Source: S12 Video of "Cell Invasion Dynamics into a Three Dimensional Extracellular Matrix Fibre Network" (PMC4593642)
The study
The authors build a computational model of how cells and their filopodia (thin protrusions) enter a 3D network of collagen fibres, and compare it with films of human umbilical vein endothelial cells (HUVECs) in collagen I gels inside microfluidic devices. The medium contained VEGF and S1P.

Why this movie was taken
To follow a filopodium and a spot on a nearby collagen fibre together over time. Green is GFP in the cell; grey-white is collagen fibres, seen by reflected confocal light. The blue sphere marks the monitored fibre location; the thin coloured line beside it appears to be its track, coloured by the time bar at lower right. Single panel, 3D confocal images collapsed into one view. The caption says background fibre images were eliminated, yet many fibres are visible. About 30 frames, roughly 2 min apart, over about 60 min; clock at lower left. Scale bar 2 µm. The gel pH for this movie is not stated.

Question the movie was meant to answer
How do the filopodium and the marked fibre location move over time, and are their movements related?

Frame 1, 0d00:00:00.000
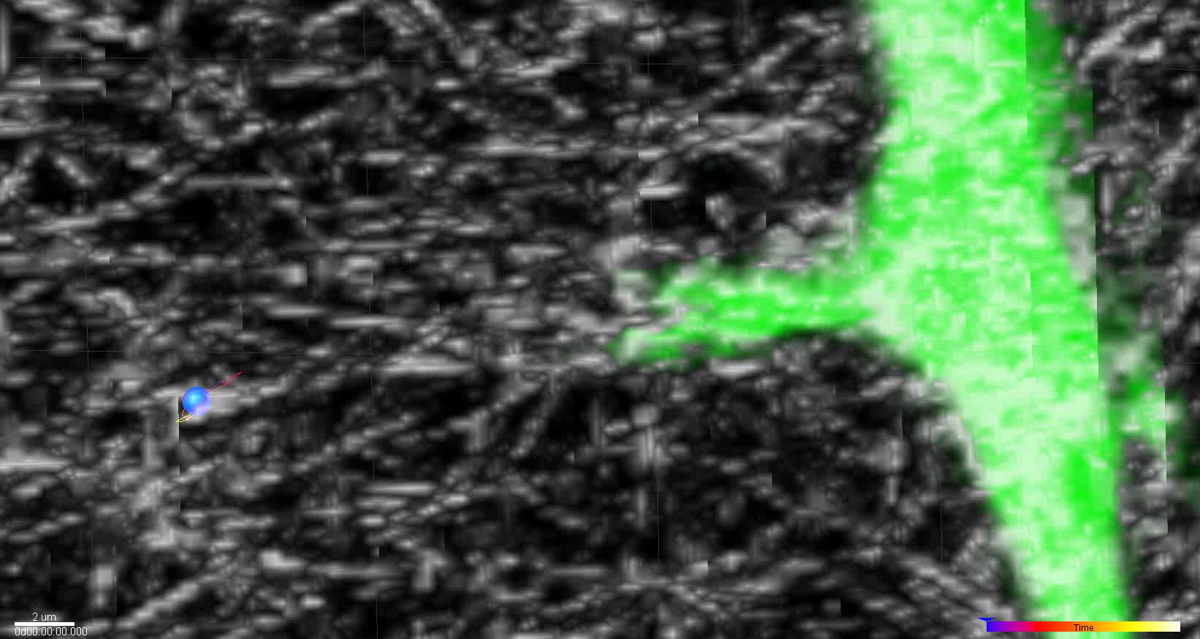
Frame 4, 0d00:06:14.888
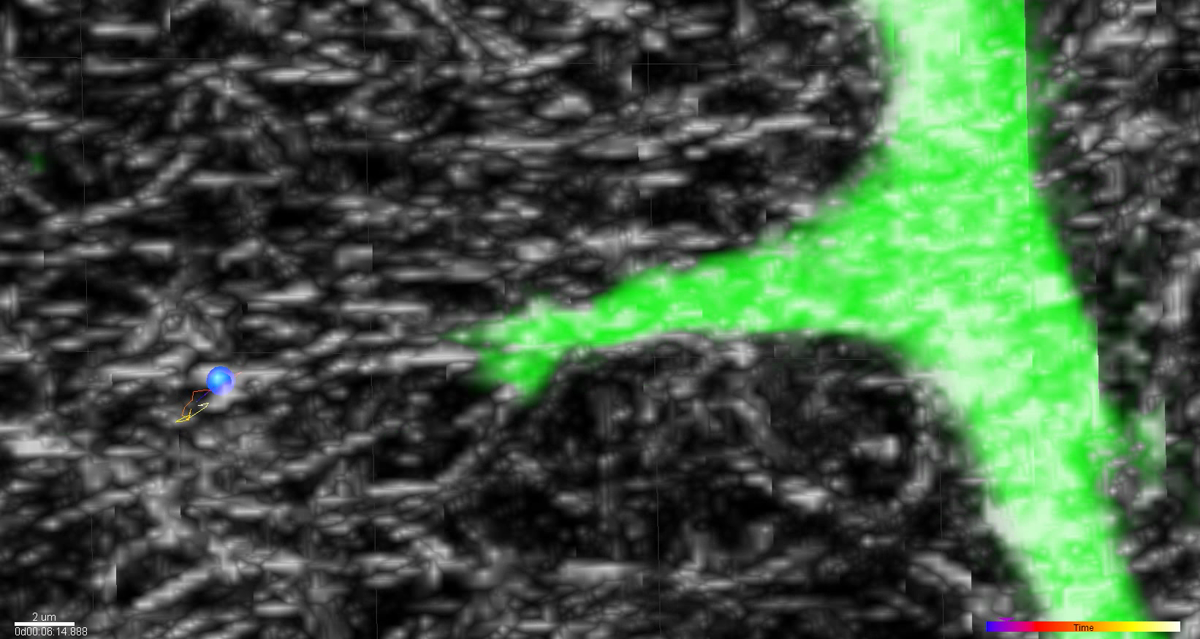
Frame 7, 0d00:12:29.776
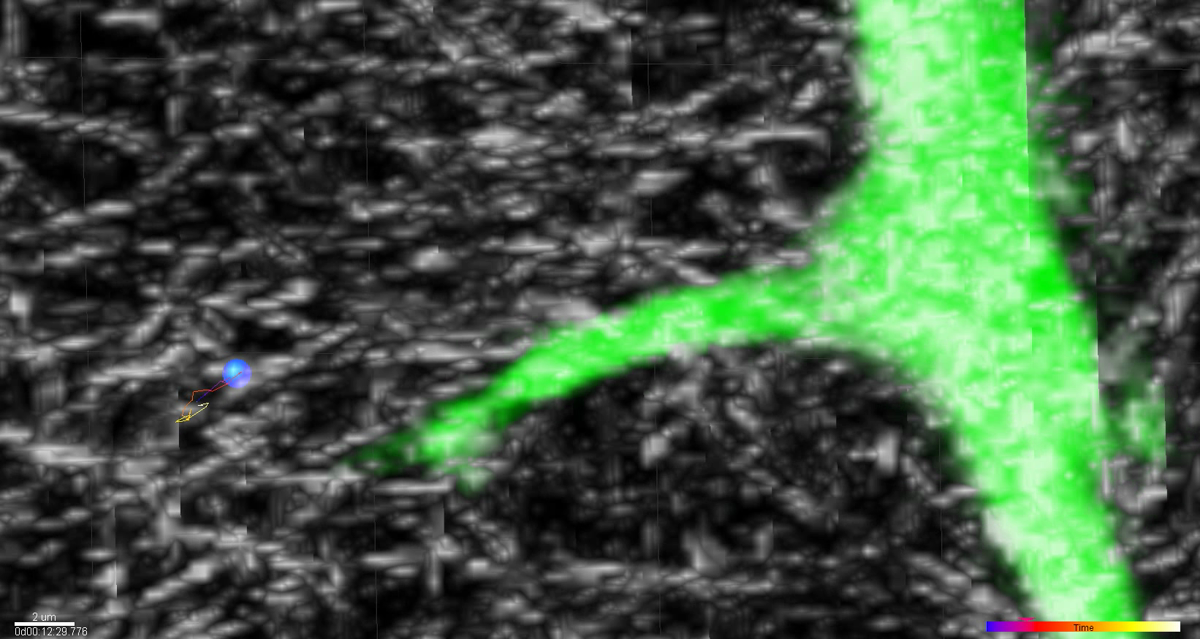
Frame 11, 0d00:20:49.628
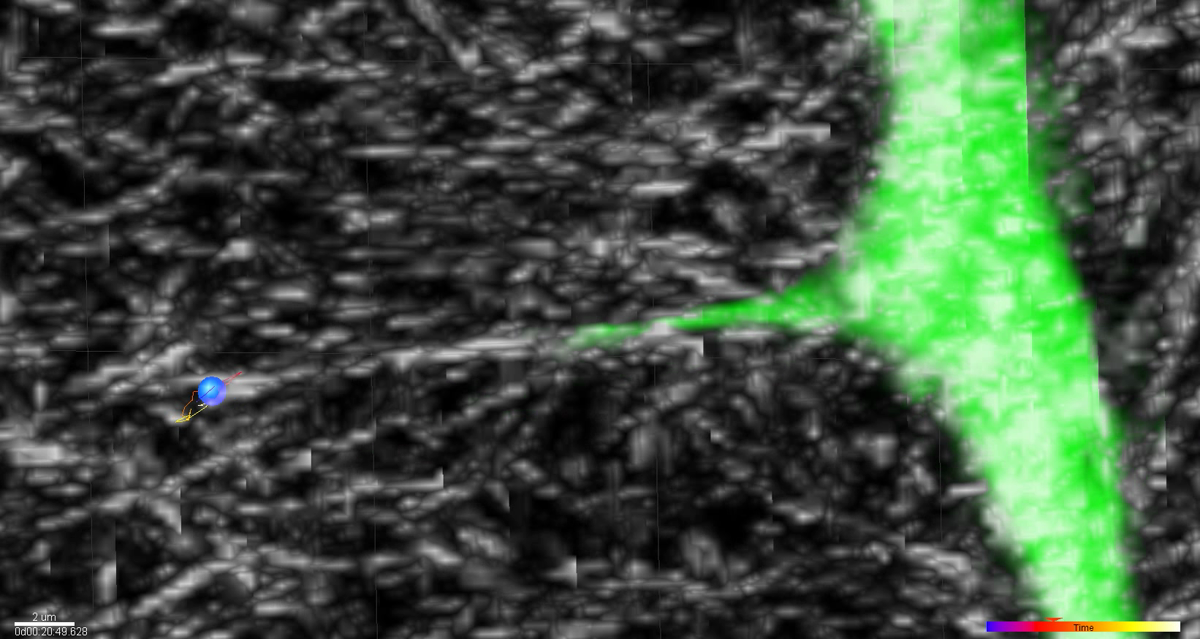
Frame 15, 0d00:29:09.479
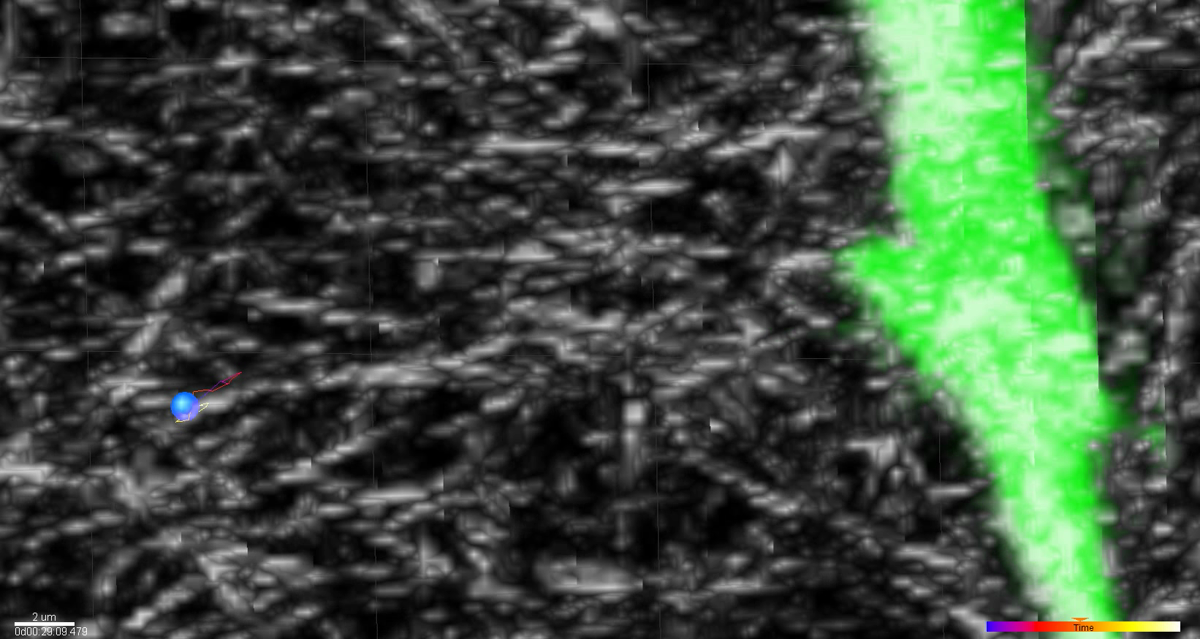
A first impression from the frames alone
Collagen recoils past its starting point, suggesting the matrix was already pre-tensioned when filming began. Seen: the marked site moves obliquely toward the cell until about frames 7-8, then returns along nearly the same line and passes its frame-1 position by roughly half a micron by frames 16-17, when the process has gone. Earlier notes found that local fibres also moved inward and back. Inference: the process was already about 8 µm long in frame 1, so frame 1 is probably a loaded state, and total traction-related strain is larger than the inward movement alone. The summary mentioned the overshoot but did not draw this conclusion. Common drift of about 0.4-0.8 µm by frame 17 is of similar size and must be removed first.

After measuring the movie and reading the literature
Collagen marker overshoots, but nearby fibres do not
When a cell's thin arm let go of the collagen, the spot marked on the film went about 0.65 µm past where it began, but after whole-field motion is removed the fibres at that spot simply came back to their starting place, so the film gives no good evidence that the collagen was already stretched when filming began.

Two things first. The decisive test, comparison with a relaxed gel, cannot be run on this film. The test that can be run, whether the fibres themselves overshoot once common motion is removed, came out mostly against the claim. Everything rests on one process in one cell.

The marked collagen site is pulled towards the cell as a process extends, then let go as it retracts. The marker moves 1.8 µm inward by frame 8 and lies 0.65 µm beyond its start at frames 16-17. The first reader saw this correctly. Subtracting drift leaves 0.30-0.48 µm.

The fibres at that spot tell a different story. Matched directly to frame 1, the patch goes 0.9-1.3 µm inward at frames 7-8, so the method sees the pull. At frames 15, 16, 17, 21 and 22 it is back within about 0.1 µm of its start: 0 of 5 frames overshoot. Of ten near-axis windows, two overshoot (0.30 and 0.36 µm), and the most strongly pulled one returns to zero. The marker is not a perfect fiducial: at frame 26 it jumps about 0.8 µm while its patch hardly moves.

Several results lean the other way. Deeper pull tends to go with more overshoot across 25 windows (p = 0.10), and a cellward patch ends 0.2-0.65 µm outward at frames 25-30. In the wide film of the same cell (S11) the marker site is 0.37-0.45 µm outward at frame 17 if the bottom field is the reference. However, its motion along x is -0.14, -0.16 or +0.07 µm depending on the reference, and its larger y motion is shared by the region above the process. The late outward drift comes long after retraction, while the cell narrows and after another process has shortened.

So pull and near-complete return are seen; pre-tension at frame 1 is untested. It may exist, since the process was already about 9 µm long, but the overshoot is not evidence for it. No other opened movie is an independent repeat (0 of 3).

The paper plots the marker's speed in Fig 5C; integrated, it follows the raw marker, overshoot included. The passages read mention neither overshoot nor drift correction. Pull and release with fibres returning is published (PMC4763258), as is the need for a stress-free reference (PMC6946139; PMC4909212). What is left is a caution about reading Fig 5C without drift correction.

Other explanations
(1) Overshoot = release of load already present at frame 1 (about 15%). The necessary test, a relaxed reference after cytochalasin D or lysis, cannot be run on this film. The runnable test, local overshoot after drift subtraction, came out mostly against. For: process about 9 µm long at t=0 (Fig 5D); marker and 2 of 10 windows; S11 with bottom reference. Frame 1 may still carry load on general grounds, but the overshoot does not show it.
(2) Unloading or translation of other parts of the cell (about 15%). For: the cell narrows, another process retracts, and near-axis fibres end outward at frames 25-30, long after retraction. Mid-axis fibres in S11 had x -0.32 µm at frame 7 with the process still out, -0.24 at frame 17, -0.86 at frame 29, so this is not timed to the retraction. Against: none that excludes it.
(3) Plastic rearrangement or pushing by the process (about 5%). For: fibres above the process moved outward while it was extended. Against: this largely reversed by frame 17 (x -0.57 to +0.01).
Percentages are judgement.

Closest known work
Nearest: PMC4763258 (opened, passages read): endothelial sprouts in collagen show pull, then release as lamellipodia retract, with fibres able to return to their original positions. Same as what remains here; differs in using beads and lamellipodia. PMC6946139 (opened, passages): absolute displacement around endothelial protrusions is taken from a cytochalasin D stress-free state, and only incremental displacement is used without one; that is the principle behind the finding. PMC4909212 (opened, passages): reflectance images of collagen before and after cytochalasin D. PMC6414652 (opened, passages): stretch and sudden recoil of synthetic fibres by whole cells. PMC11711618 (abstract only). Nothing new in biology is left; only a drift caution for Fig 5C.

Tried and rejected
Chained frame-to-frame displacement of the marker patch: accumulates error (+0.94 µm at frame 17 against 0.14 by direct match). Direct match at frame 9: failed (correlation 0.28, hit the search limit). S11 bottom field as sole drift reference: far-field blocks differ by about 0.2 µm in x at frame 17. S14 as a replicate: median radial motion +0.6 to +0.8 µm beyond 15 µm but about 0 within 10 µm, the wrong pattern for local release; tracking may lock on the drawn tracks. S11 duplicates most frames and loops at its end; only 15 distinct times were used.

